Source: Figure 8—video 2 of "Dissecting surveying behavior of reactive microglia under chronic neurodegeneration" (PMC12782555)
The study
The authors infect mice with prions (mouse-adapted SSLOW strain), cut acute slices of cerebral cortex and film how microglia and other myeloid cells behave around neurons during the disease, compared with non-infected mice.

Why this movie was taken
It is part of a test of the purinergic receptor P2Y6. The slice is from an SSLOW-infected Cx3cr1/EGFP mouse at an early clinical stage and was treated with the P2Y6 antagonist MRS-2578 (2 µM). Green is EGFP expressed from the Cx3cr1 locus, which labels myeloid cells, including microglia. Blue is Hoechst, a nuclear stain used by the authors to locate neurons; neuronal cell bodies have no separate label. Single panel; the dashed rectangle marks the cell of interest. One frame every 5 min for 3 h, 10X objective, z-stacks. Scale bar 50 µm. The file appears to be a screen recording, so handles, a player bar and its clock (playback time, not real time) may appear.

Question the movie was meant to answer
With P2Y6 inhibited, how does the boxed green cell move and change shape over time, and how does it relate to nearby nuclei?

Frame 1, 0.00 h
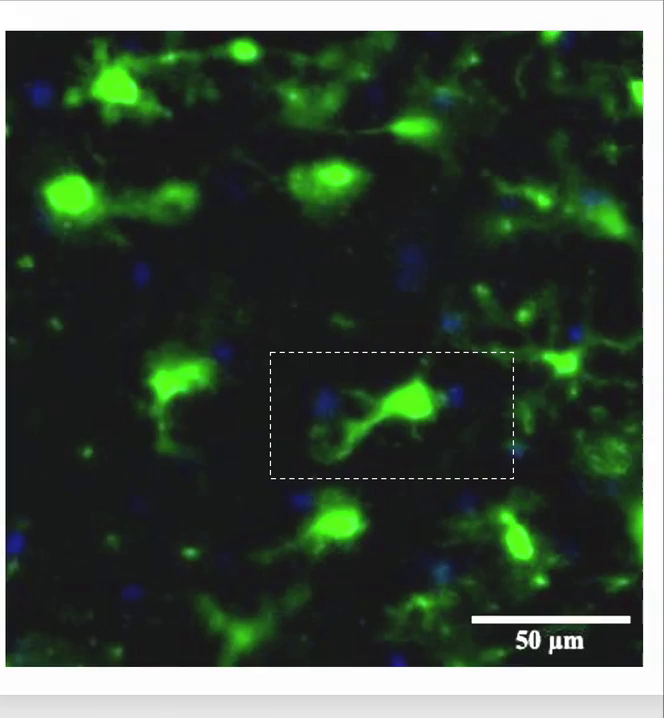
The system is prion-infected cortex, where microglia and other myeloid cells work among neurons that may be stressed by the disease. In healthy brain, microglia hold fairly fixed territories and survey with fine, branched processes that constantly extend and retract while the soma stays put. In chronic neurodegeneration they become reactive, often with larger somata and fewer, thicker processes, and can contact or wrap neuronal bodies. P2Y6 is a Gq-coupled receptor for UDP; in other work, UDP released by injured neurons acts through it to promote phagocytosis. With MRS-2578 blocking it, the experiment asks how the cell moves and contacts neighbours without that signal.

The Cx3cr1-EGFP cells already look reactive: many have bulky somata and short or thick processes, though a few keep longer, thin ones. The boxed cell is strongly polarized. Its soma, about 15 µm across, lies close to one Hoechst-stained nucleus, while a stout process reaches roughly 30 µm the other way and opens into a curved, loop-like ending below a second nucleus. That ending could be a cup around a neuronal body, but the neuronal cytoplasm is unlabelled, so contact is a guess. A single frame cannot say whether the process is leading, trailing or anchored.

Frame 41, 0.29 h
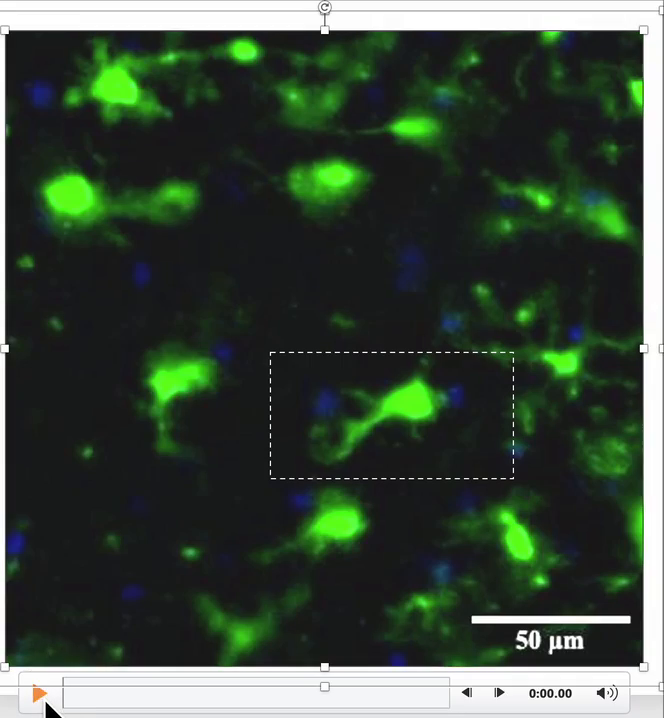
No biological time appears to have passed: the boxed Cx3cr1-EGFP cell, its stout process with the loop-like ending, and every neighbouring cell and Hoechst-stained nucleus are unchanged, and the embedded player still reads 0:00.00 because playback has not begun. The label of 0.29 h therefore does not represent real slice time.

This stillness cannot be read as an effect of MRS-2578 or as a sign that the cells are immobile. In other work, living microglia remodel fine processes within minutes, so complete identity even in the thinnest branches fits a held first image rather than paused surveillance. Whether the boxed cell stays anchored beside its adjacent nucleus, or moves along its process toward the second one, remains open. This arrangement is the starting point against which later movement should be judged.

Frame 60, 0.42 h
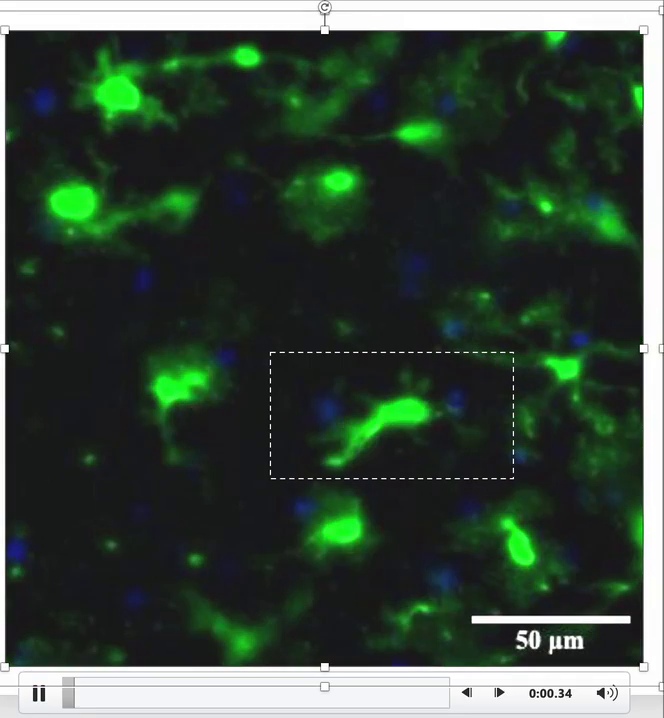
The boxed Cx3cr1-EGFP cell is remodelling and has begun to shift its body into its process, so it is motile with MRS-2578 present. Playback has now advanced by at least one 5-min step. Measured against the surrounding nuclei, which drift slightly together, the broad triangular soma has become elongated and its rear edge has drawn back about 3 µm from the nearer nucleus, leaving a faint thread toward it. The stout process has thickened, and its loop-like ending has given way to a brighter, blunt tip below the second nucleus. Short protrusions have appeared on the soma's flank.

Cytoplasm is probably flowing into the process as actomyosin contracts the rear, though a tilt in depth could also shorten the soma. The loop's rapid loss weakens the idea of a stable cup around a neuron. Neighbouring cells also reshape thin processes and veils while their somata mostly stay put, so fine surveillance continues. Without an untreated comparison, none of this can be attributed to P2Y6 inhibition.

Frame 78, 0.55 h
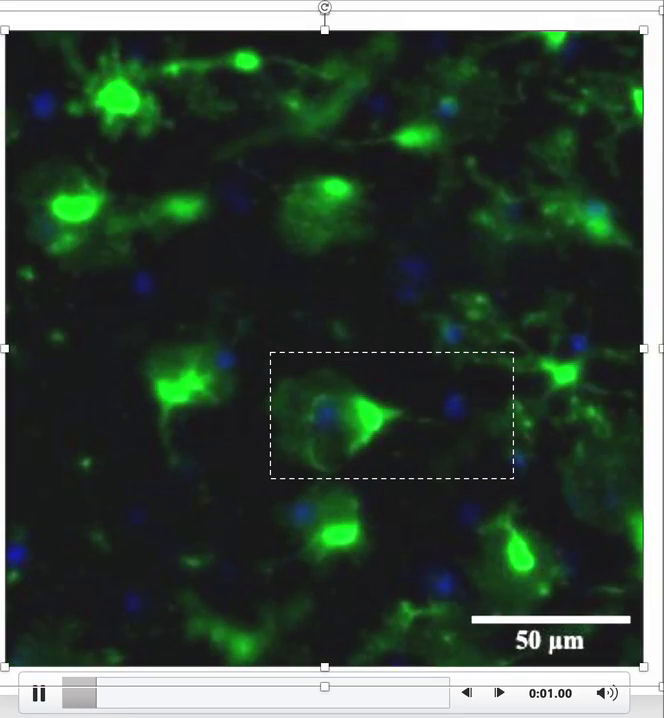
The boxed Cx3cr1-EGFP cell is migrating toward the second nucleus and spreading a thin veil around it. In two imaging steps, probably 10 min, its soma moves about 10 µm, while that nucleus hardly shifts, so the cell crawls rather than drifting with the tissue. First, the stout process is replaced by a wedge-shaped body with a dim veil ahead; then the body compacts, its front becomes concave toward the nucleus, and the veil widens to about 25-30 µm. The rear tapers into a thread.

Branched actin probably pushes out the veil while myosin pulls up the rear. The early loop's loss did not end the encounter, as my last note implied: the cell may now be enveloping a neuronal body, though the veil could lie above or below it. The upper-left neighbour also forms a crescent body with a rounded veil. If MRS-2578 is blocking P2Y6 effectively, these behaviours do not strictly require it.

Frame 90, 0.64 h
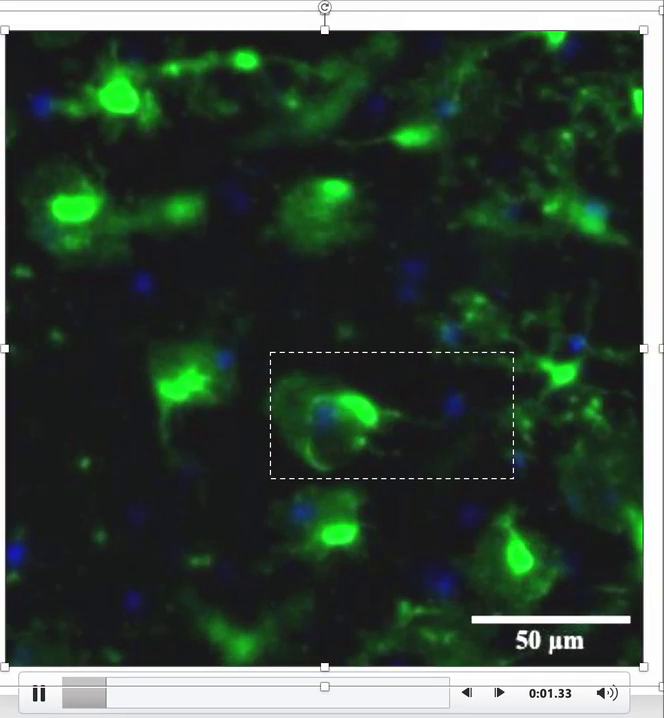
The boxed Cx3cr1-EGFP cell has switched from crawling to wrapping its body around the second nucleus. In one imaging step, 5 min of slice time, its wedge-shaped soma bends into a crescent over one side of that nucleus, its centre shifting only about 4 µm. A curved edge brightens on the opposite side, and together they partly enclose a dark space about 15-20 µm wide that also contains the nucleus. The rear cone shrinks to a short stub, with small protrusions beside it.

That space is the size of a neuronal body, so a neuron probably excludes EGFP there while the cell moulds itself to its surface, perhaps by adhesion and actin-driven spreading. This strengthens the envelopment reading, but neither closure in depth nor engulfment is shown. The shrinking rear suggests cytoplasm is moving into the contact. In other work, UDP acting on P2Y6 promotes formation of the phagocytic cup (PMC4336556); a cup-like shape with MRS-2578 present means either that this wrapping does not need that signal or that the block is incomplete.

The spiky neighbour near the tissue corner pulls in part of its short fringe and reaches a beaded process to an adjacent nucleus while its soma stays put, and several crescent cells keep their veils. Surveillance and stable wrapping-like shapes therefore coexist under MRS-2578.

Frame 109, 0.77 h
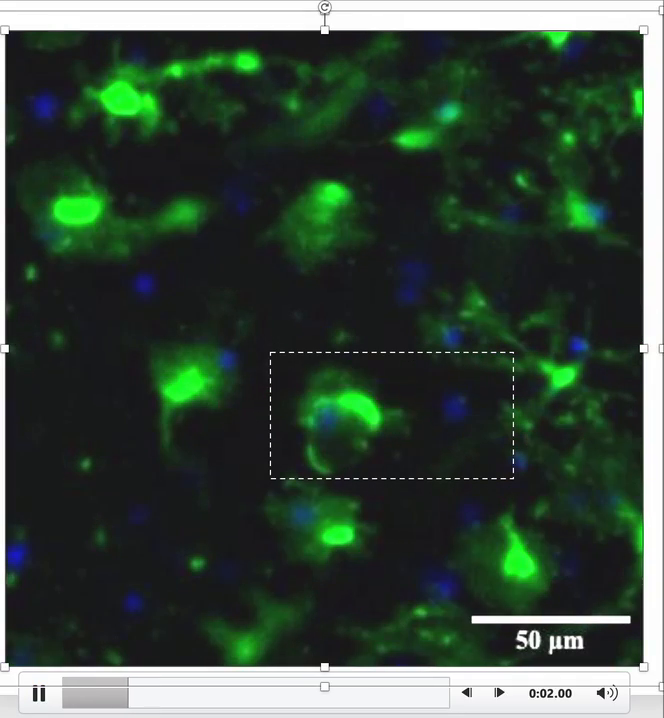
The boxed Cx3cr1-EGFP cell has stopped advancing and holds its cup around the second nucleus while pulling in the membrane that lies outside it. Over two imaging steps, 10 min of slice time, its soma shifts less than 2 µm relative to that nucleus and spreads further into an arch. The outer veil persists through the first step, then its far edge withdraws about 8-10 µm in the second, while the curved arm on the opposite side remains. The thin rear thread gives way to a short, ragged fringe.

Selective loss of the outer veil suggests that membrane touching the presumed neuron is held by adhesion, while unattached lamella is pulled back. The dark, neuron-sized space does not visibly shrink, so this looks like wrapping rather than ingestion. Whether it is consolidation or the start of withdrawal is open, and membrane could also have left the imaged depth.

On the far side of the first nucleus, a small-bodied neighbour's clumped process becomes a fan on a thicker stalk, and another cell's branches rearrange into a small hook. Fine remodelling therefore continues around stationary somata with MRS-2578 present.

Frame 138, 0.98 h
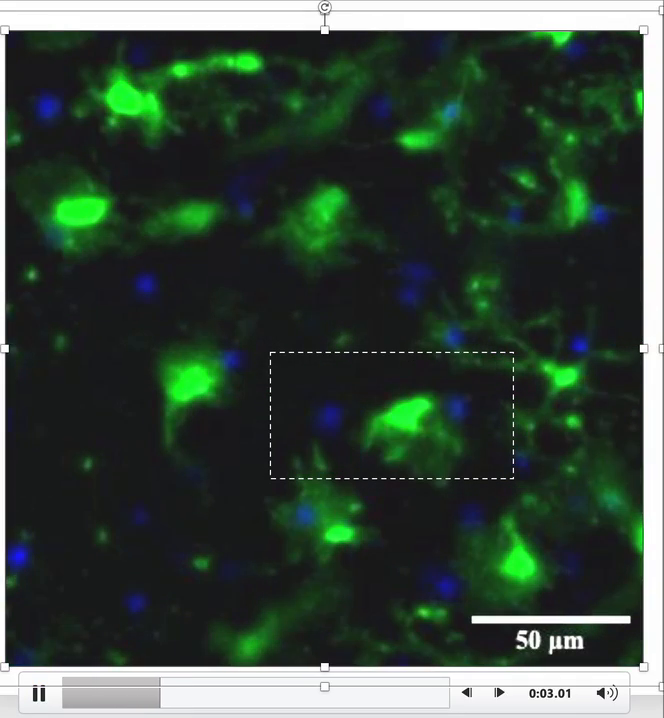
The boxed Cx3cr1-EGFP cell has let go of the second nucleus and crawled back toward the first, beside which it started. Over three imaging steps, 15 min of slice time, its soma moves about 14 µm while both nuclei barely shift. First, the crescent straightens into a wedge pointing at the first nucleus, one arm still on the second and the curved arm reduced to a bright spot. Next, in the largest advance, the rear pulls free and a dim veil spreads beside and below the first nucleus. Finally, the soma slows next to it, trailing ragged processes.

The front-rear axis has reversed, probably through new actin protrusion on the former rear and myosin-driven detachment. The released nucleus stays in place, arguing against engulfment. The loss of the outer veil just before may have begun the release.

The neighbour below sends short spikes about 10 µm closer to the second nucleus, perhaps resurveying the vacated space. The central neighbour starts to draw its soma into its own rounded veil, about 5 µm over the interval, so the boxed cell is not the only one moving its body. With MRS-2578 present, wrapping is therefore reversible, though no control in this movie shows whether P2Y6 affects its duration.

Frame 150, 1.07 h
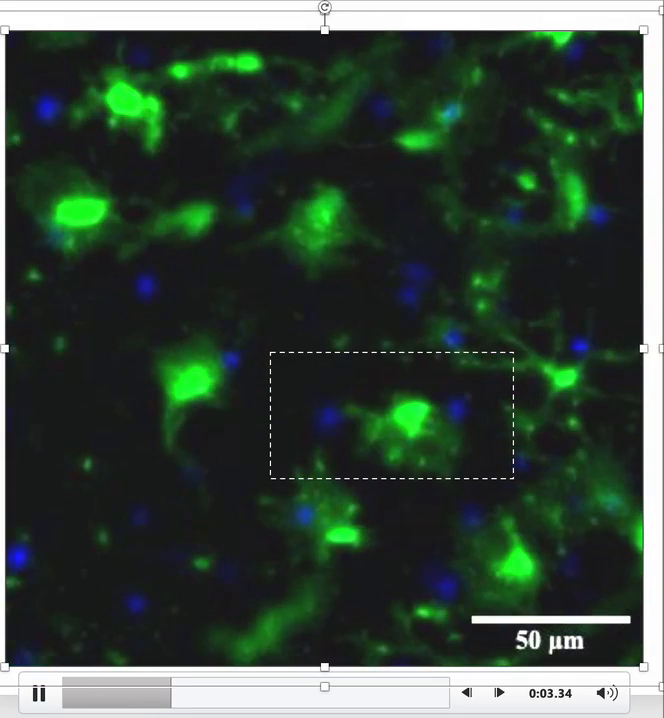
The boxed Cx3cr1-EGFP cell has paused beside the first nucleus and resumed probing toward the second. In this single imaging step, 5 min of slice time, its soma shifts only about 2 µm and rounds up from a wedge into a compact triangle, as expected if the pull that drove its crawl has relaxed. From the trailing side, one slender process now extends several micrometres and ends at the edge of the second nucleus. The veil below the soma persists but becomes more ragged and spotted.

Local actin assembly probably drives the process while the soma stays anchored, a return from crawling to process-based surveying. The cell may be re-contacting the presumed neuron it released, so that release did not end its interest, though a chance extension is equally possible.

The neighbour below keeps its spikes in the vacated space, pulling them back only 1-2 µm, so two cells now probe toward the same nucleus from different sides. With MRS-2578 present, directed-looking process extension still occurs, but P2Y6's contribution remains untested here.

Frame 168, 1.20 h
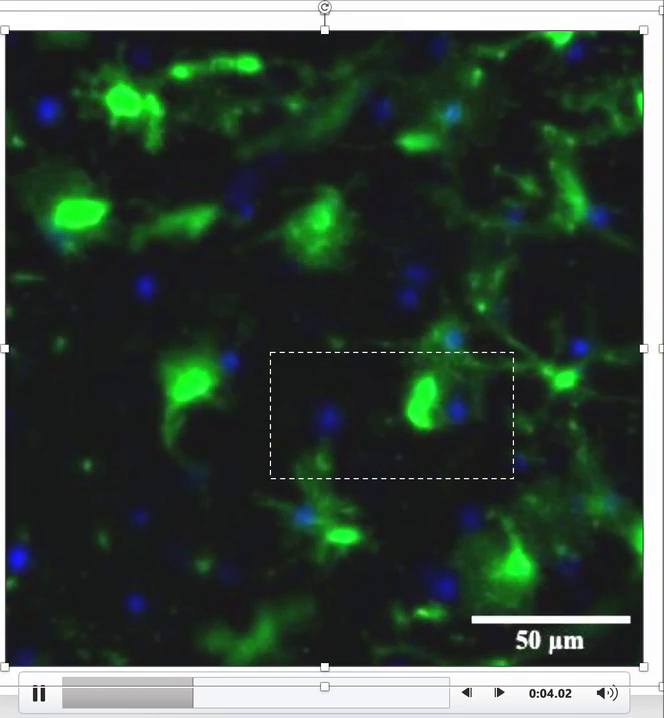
The boxed Cx3cr1-EGFP cell has committed to the first nucleus and is probably beginning to wrap the neuron there. Over two imaging steps, 10 min of slice time, it first gathers its spotted veil into two stout trailing processes, one forked near the second nucleus, while a wedge of cytoplasm reaches the first. In the second step the trailing processes vanish except for a faint remnant, the soma shifts about 6 µm and bends into a kidney shape alongside the first nucleus, and a dim veil spreads toward another nucleus above, with a faint strand on the far side.

Myosin-driven retraction probably returned cytoplasm to the soma while actin spread the new front, although the veil may partly belong to another cell. The renewed probing I described was therefore brief and has led to no return so far. The sequence of rear loss, crescent and veil resembles the earlier encounter, suggesting serial sampling of neurons under MRS-2578.

As the boxed cell turns away, the neighbour below pushes a spike to the rim of the second nucleus, then broadens it into a lamella, its soma fixed beside its own nucleus. Its advance into the vacated space suggests that myeloid cells take turns surveying the same target, though this could be coincidence.

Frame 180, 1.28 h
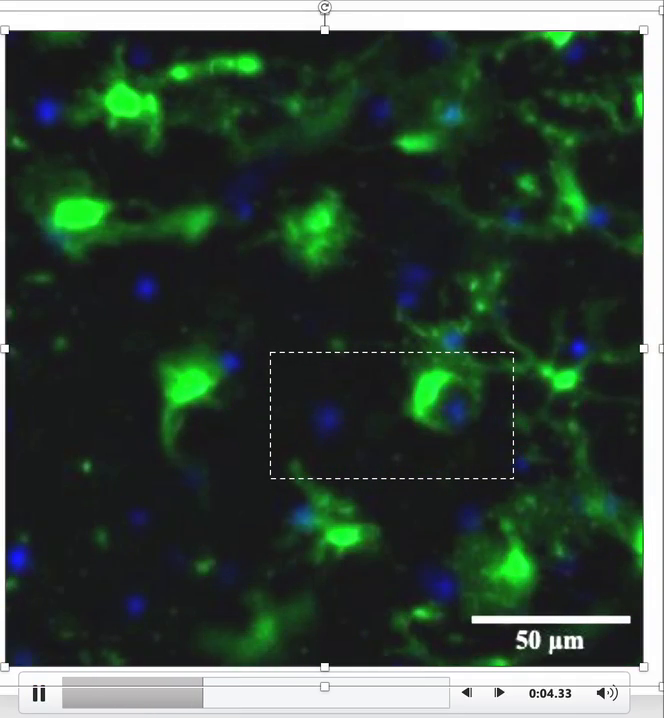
The boxed Cx3cr1-EGFP cell is now wrapping the first nucleus, turning the probable contact of my last note into a near-complete cup. In one imaging step, 5 min of slice time, its kidney-shaped soma flattens into a crescent and shifts about 4-5 µm. A tapering arm curves beneath the nucleus, while a dim, granular veil follows the far side. Together they outline a dark space roughly 12-15 µm across, with the nucleus off-centre, as expected if unlabelled neuronal cytoplasm fills the rest.

Actin-driven spreading along an adhesive neuronal surface probably shapes the cup, but closure in depth is not shown. Repeating the first encounter's crescent-and-veil form at a second nucleus strengthens the serial-sampling idea, and shows wrapping can restart with MRS-2578 present.

Around the nucleus above, diffuse veil gives way to fine branches, so part of that earlier veil probably belonged to a neighbour. The cell below narrows its broad lamella into a slender process and draws back from the second nucleus, while its soma stays put.

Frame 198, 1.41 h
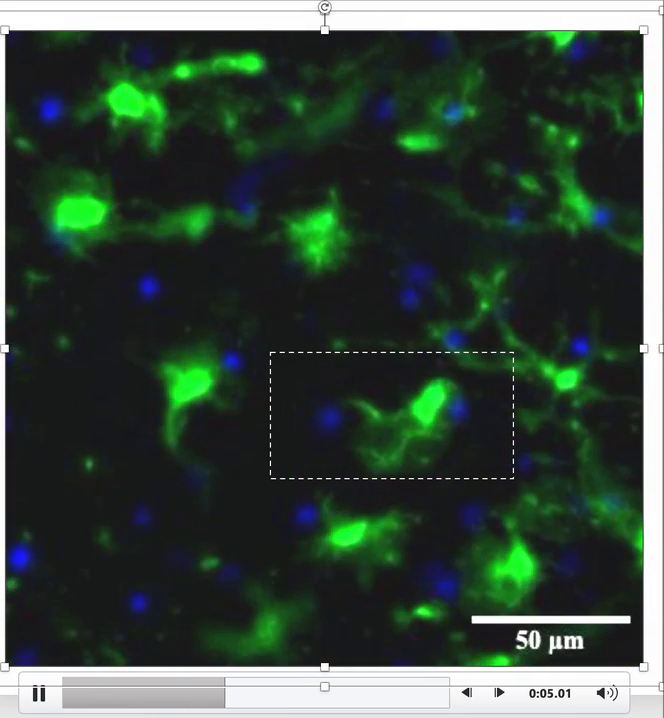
The boxed Cx3cr1-EGFP cell completes its wrap around the first nucleus, then opens it and sends its membrane back toward the second. In the first of two 5-min steps, the lower arm and far-side veil brighten into a near-closed ring, while short processes sprout from the cell's back. In the second, the ring disappears, the crescent becomes a compact oval still touching the nucleus, and a ribbed veil spreads about 20-25 µm away, with a slender process ending near the second nucleus.

The soma shifts only about 5 µm and keeps touching the first nucleus, so protrusion precedes any crawl. Membrane and actin from the released cup probably feed the new front. The first nucleus remains in place, so this second encounter also looks like reversible wrapping rather than engulfment, supporting serial sampling with MRS-2578 present.

The neighbour below likewise withdraws from an adjacent nucleus and spreads a veil on its opposite side around a nearly stationary soma, so rapid redirection is not unique to the boxed cell.

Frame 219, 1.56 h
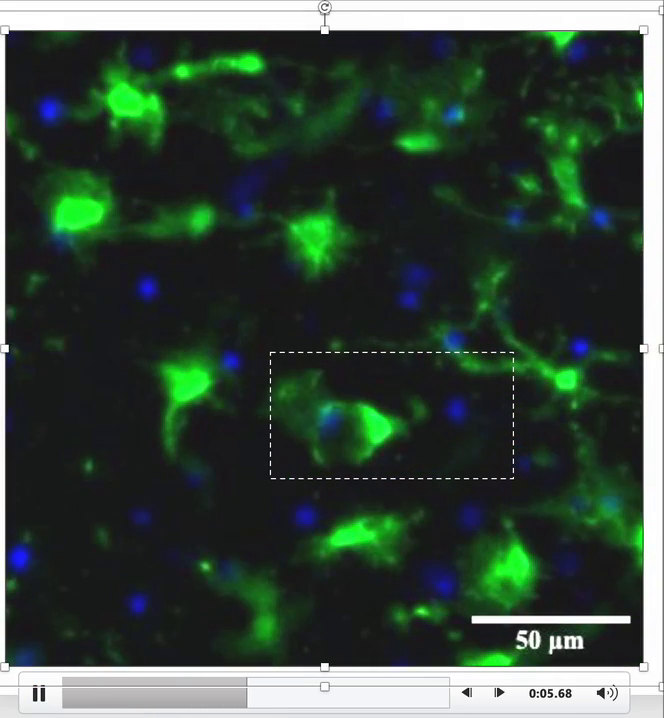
The boxed Cx3cr1-EGFP cell has left the first nucleus and returned to the second, where it is rebuilding a cup. In the first of two 5-min steps, its soma jumps about 13-14 µm, the fastest move so far, and its veil reaches past the second nucleus, brightening into an arc along the far side. In the second, the soma advances another 7-8 µm and flattens into a concave wedge, its arms joining the arc around a dark, neuron-sized space with the nucleus at its edge. A small remnant trails behind.

The veil probably gripped the target first, then myosin pulled the soma after it. The veil overlaps the nucleus, so part of it probably lies above or below. Both nuclei stay put, again arguing against engulfment. This is now a revisit, so shuttling between two neurons fits better than simple serial sampling, and the earlier probing may have kept contact with the target. MRS-2578 does not abolish re-engagement.

A dim neighbour near the lower edge extends a broad process toward another nucleus.

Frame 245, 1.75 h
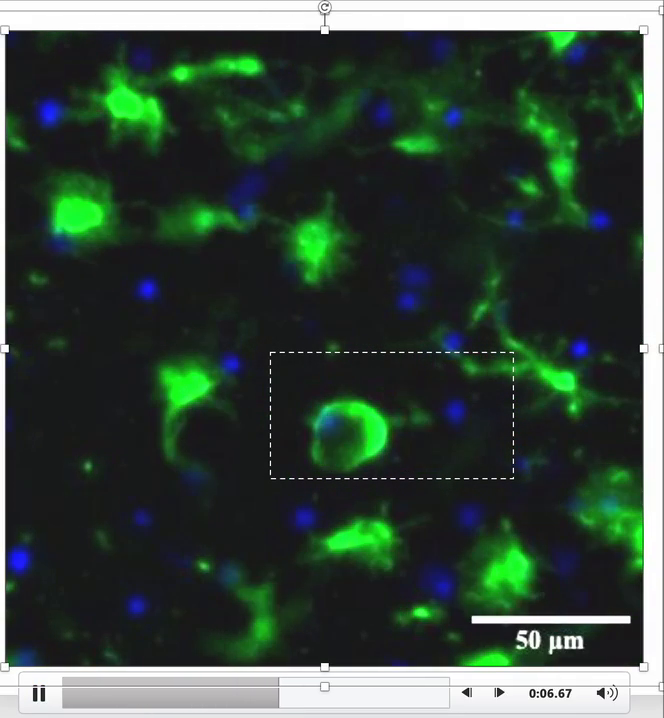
The boxed Cx3cr1-EGFP cell has settled into its fullest wrap so far, nearly encircling the second nucleus and the presumed neuronal body around it. Over three imaging steps, 15 min of slice time, its soma barely advances. In the first step, the veil beyond the nucleus withdraws and the wedge flattens into a crescent. The thin arms then join into a ring about 22-24 µm across, which persists through the last step. Faint EGFP inside suggests membrane also covers the neuron above or below.

Adhesion probably retains the contacting membrane while unattached veil is retracted. Veil loss here accompanies closure, so it does not by itself signal release, as I suggested for the first encounter. The nucleus remains in place and the enclosed space does not collapse, so ingestion is not shown. What I called a remnant is a thin process still pointing toward the first nucleus.

Near the right edge, a neighbour withdraws its broad extensions into a ragged mass; the left neighbour's tail curls into a hook. Sustained wrapping thus occurs with MRS-2578 present.

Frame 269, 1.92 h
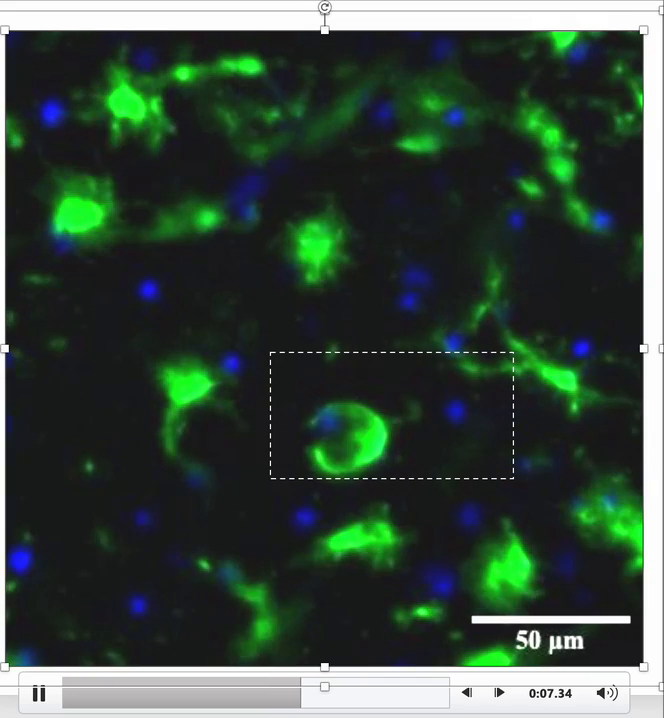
The boxed Cx3cr1-EGFP cell is holding its place around the second nucleus while rearranging the cup that grips the presumed neuron. Over two imaging steps, 10 min of slice time, its soma barely moves. In the first step, the arm on the far side dims and frays while the soma's inner edge spreads into the enclosed space. In the second, the lower arm thickens and brightens into a hook, whereas the membrane beside the nucleus fades, leaving the ring open there.

Cytoplasm has probably flowed from the soma into the lower arm, with actin rebuilding one side of the contact as the other loosens, although membrane could also have shifted in depth. The full wrap is thus dynamic, and this gap could be remodelling or early release. The nucleus stays put and the neuron-sized space persists, so engulfment is still not shown.

The thin process toward the first nucleus curls and weakens, but the central spiky neighbour keeps reshaping its fringe around a fixed soma, so local surveying continues with MRS-2578 present.

